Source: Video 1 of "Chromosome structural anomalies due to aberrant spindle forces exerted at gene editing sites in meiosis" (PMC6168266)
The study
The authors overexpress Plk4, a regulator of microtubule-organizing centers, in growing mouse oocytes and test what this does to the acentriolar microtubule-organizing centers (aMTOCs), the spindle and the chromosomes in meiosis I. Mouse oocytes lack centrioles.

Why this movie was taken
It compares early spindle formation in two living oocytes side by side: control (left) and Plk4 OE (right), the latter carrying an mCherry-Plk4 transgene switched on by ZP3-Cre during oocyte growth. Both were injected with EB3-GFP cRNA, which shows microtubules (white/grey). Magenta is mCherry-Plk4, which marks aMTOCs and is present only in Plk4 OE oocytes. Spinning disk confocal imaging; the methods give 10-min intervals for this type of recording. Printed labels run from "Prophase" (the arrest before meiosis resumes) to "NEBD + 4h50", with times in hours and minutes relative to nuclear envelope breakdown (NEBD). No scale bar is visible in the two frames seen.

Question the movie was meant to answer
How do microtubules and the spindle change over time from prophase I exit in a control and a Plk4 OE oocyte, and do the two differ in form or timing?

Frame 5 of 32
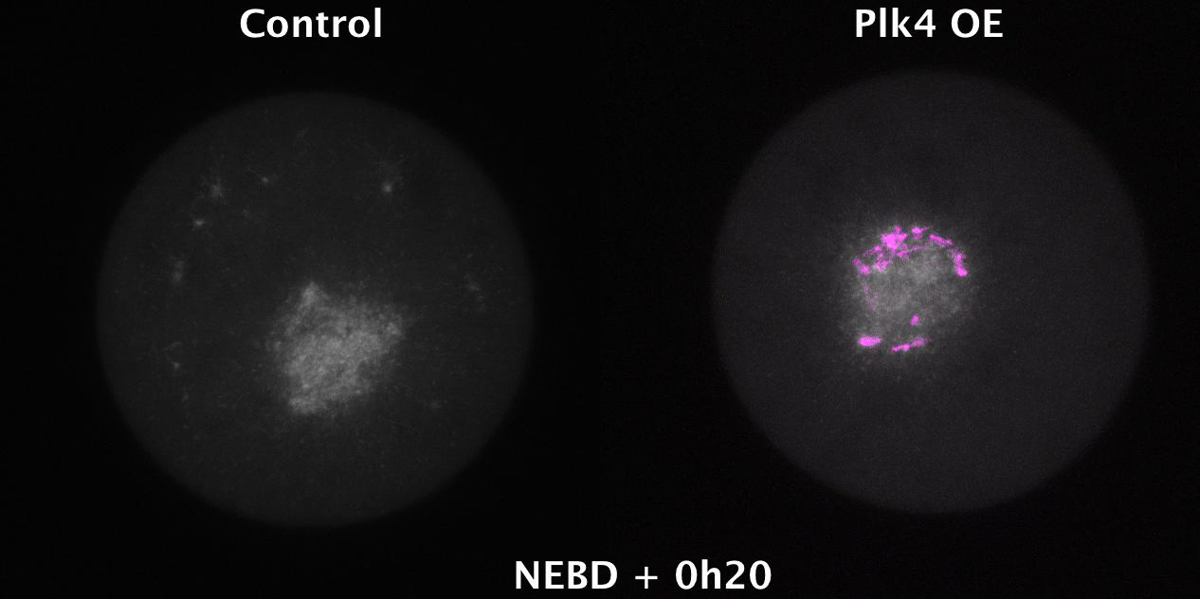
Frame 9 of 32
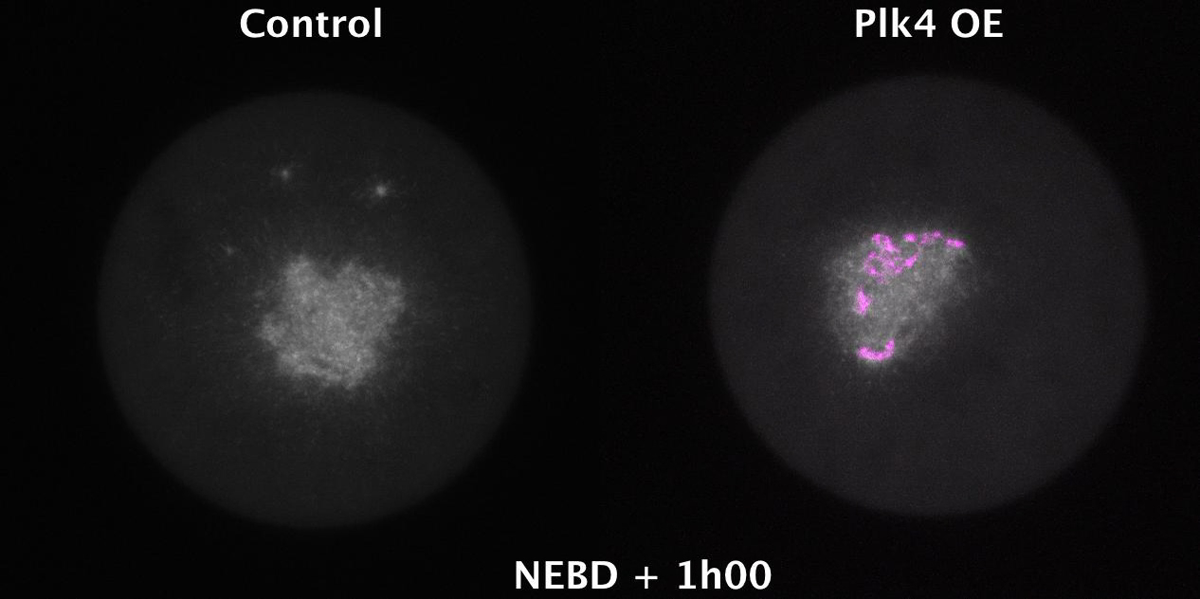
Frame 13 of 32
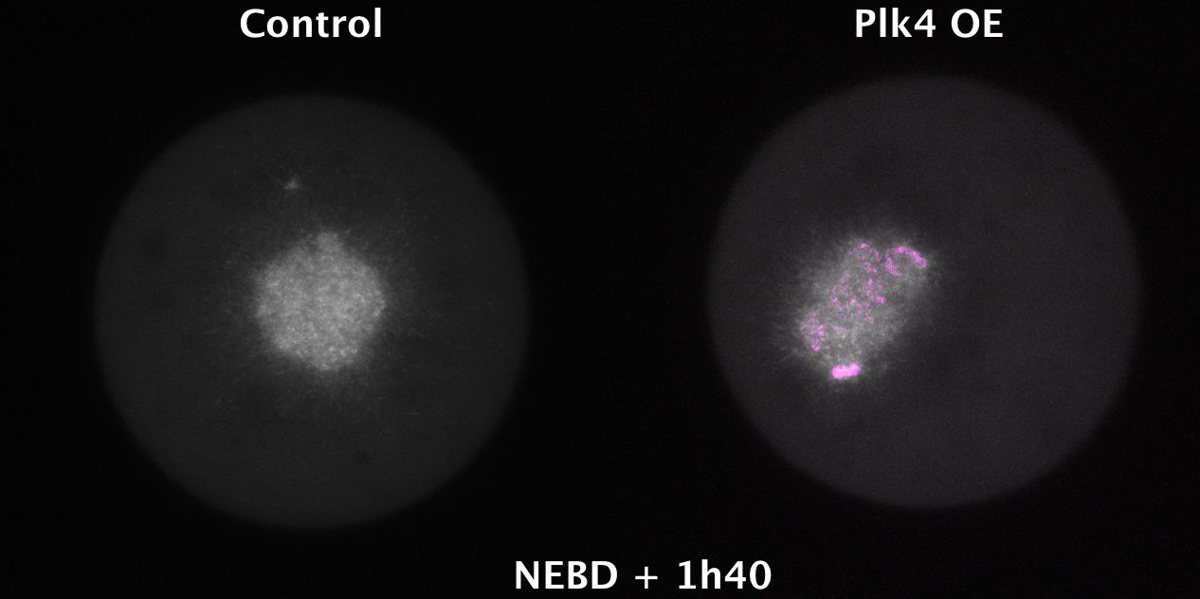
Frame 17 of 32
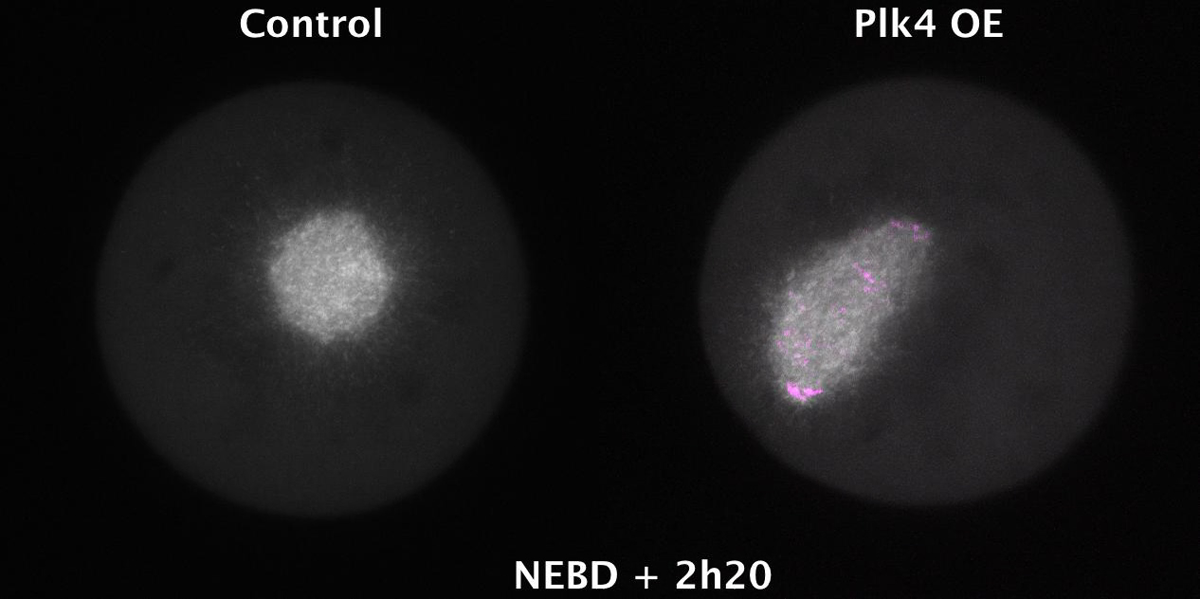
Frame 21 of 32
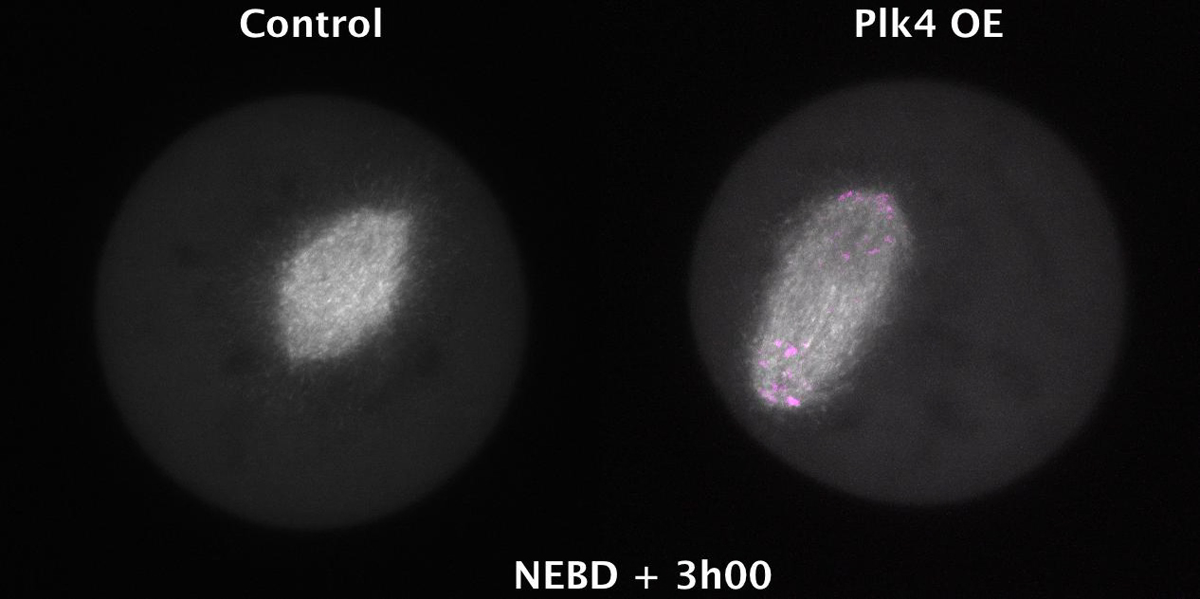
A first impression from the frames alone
Plk4 OE oocyte fills the nuclear region with microtubules earlier and becomes bipolar without the long ball stage seen in the control. Seen: in the frame before the NEBD label, EB3-GFP fills the ribbon-bounded region in Plk4 OE, while the control has only foci. OE is oblong by 1h40 and clearly bipolar by 2h20. The control compacts into an almost round ball that lasts to 2h20 and is bipolar only by 3h00. A possible offset of one frame or so in envelope breakdown cannot account for a 70-100 min lead. Inference: excess Plk4 may do more than speed up nucleation. It may bypass the isotropic ball intermediate, because aMTOCs already stretched and divided supply two microtubule-generating sides from the start. Elongation followed soon after an axis appeared in both oocytes, so the slow step may be choosing an axis, not kinesin-5 sliding itself.

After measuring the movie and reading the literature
Extra Plk4 makes egg spindles elongate early
In the one pair of mouse egg cells filmed, the cell with extra Plk4 lengthens its spindle earlier and never pauses as a round ball as its control does; the paper already reports earlier two-poled spindles, and why the ball is skipped was not tested.

Some tests could not be run: the movie holds one oocyte per condition, NEBD has no independent marker, and aMTOCs are unlabelled in the control. One runnable test went against the proposed mechanism: the aMTOC axis did not predict the spindle axis better than the microtubules did.

Mouse oocytes build the first meiotic spindle without centrioles. Microtubules usually gather into a round ball after nuclear envelope breakdown and then become two-poled.

The observation holds for this pair. Before the NEBD label the Plk4 oocyte's nuclear region is full of EB3-GFP, while the control has foci. The control stays at aspect ratio 1.02-1.12 from +50 to +160 min. The Plk4 oocyte is near-round (1.17-1.18) only at +10 to +30 min, then lengthens and passes 1.5 for good at +90 against +190 min. The lead is 60-120 min by threshold but 35-45 min for the fitted start of fast elongation, close to the paper's 45 min. A frame of NEBD offset may explain much of the onset difference, not the shape difference. The ball is unlikely to be an end-on spindle.

The contrast is less simple than reported. The control was briefly more elongated than the Plk4 oocyte (1.34 against 1.18 at +30 min) before rounding up. So the difference is that this Plk4 oocyte kept its early axis and this control did not.

The mechanism is untested. mCherry-Plk4 lies in two unequal groups from about NEBD, and its layout is more anisotropic than the microtubules. Yet from +10 to +60 min the microtubule axis is already within 8° of final while the aMTOC axis is 8-20° off. Control EB3 density matches by +30 min and later exceeds the Plk4 oocyte in all nine settings, so density at that moment is not a sufficient trigger; an early head start remains possible. The Plk4 oocyte had its axis long before fast elongation began at +110 to +120 min, so axis choice was not its only slow step. KIF11 dose is known to limit elongation.

The paper states and plots earlier bipolarization (n=14 and 27, overlapping ranges), shows what appears to be this pair in Fig. 3D and confirms it in fixed cells. Skipping the ball is known for kinesin-14 overexpression. What I did not find in print is a retained early axis with slow-then-fast elongation under Plk4 overexpression, seen in 1 of 1 oocytes. Plotting length and aMTOC spread across the paper's 41 live oocytes would test it.

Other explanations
1. Early microtubule density or head start alone sets timing (authors). For: 1.4x EB3 at NEBD, correlation with aMTOC number. Against: the density lead is gone by +30 min here, though an early head start could still matter. About 45%, overlaps the best explanation.
2. NEBD offset. OE frame 2 already looks post-NEBD. Explains 10-20 min: about 50% for the onset difference, 5% for the shape difference.
3. Control ball is a spindle tilted in z. Against: steady length x width², granular texture. About 8%.
4. Ordinary oocyte variation. Fig. 3E ranges overlap, one control is bipolar near 1.3 h. For ball bypass being a Plk4 effect, about 35% that variation explains it.
5. Plk4 kinase activity, e.g. through Aurora A. More Plk4 by cRNA did not significantly raise EB3 at NEBD (P=0.1358, n=7), a small sample, and bipolarization timing after cRNA is not shown in what I read. About 20%.
6. mCherry leakage into grey. Interior fill is grey between ribbons. About 5%.

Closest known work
PMC6168266 (opened): same movie; acceleration reported.
Nearest outside paper: PMC5797964 (passages read). HSET (kinesin-14) overexpression, EB3 imaging, bipolar at 1h19 vs 4h03, 'skipping the microtubule ball stage'. Same: ball bypass. Differs: motor sliding rather than Plk4/aMTOCs, larger advance.
PMC5674873 (passages read): Plk4 inhibition slows nucleation, bipolarity still forms; names a ball-like stage. Opposite perturbation.
PMC4501430 (passages read): blocking aMTOC fragmentation via PLK1 gives transient monopolar spindles.
PMC12457643 (passages read): KIF11 dose limits elongation of the spherical spindle, so sliding can be limiting.
PMC7253481 (passages read): Prc1 depletion delays bipolarization.
Left as new: slow-then-fast elongation from a retained early axis under Plk4 overexpression, in one oocyte.

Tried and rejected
AMTOC axis as early predictor of the spindle axis: came out against (8-20° off while EB3 is within 8°). Control isotropic from the start: false (transient AR 1.34). End-on tilt of the ball. NEBD offset as whole cause. Axis choice as the only slow step. Density as instantaneous trigger (crossover holds in 9 settings). A fixed 70-100 min lead (60-120 by AR cutoff, 35-45 by fitted onset). Repetition: not testable. No open paper surfaced on ball bypass under Plk4 overexpression; titles and abstracts only.

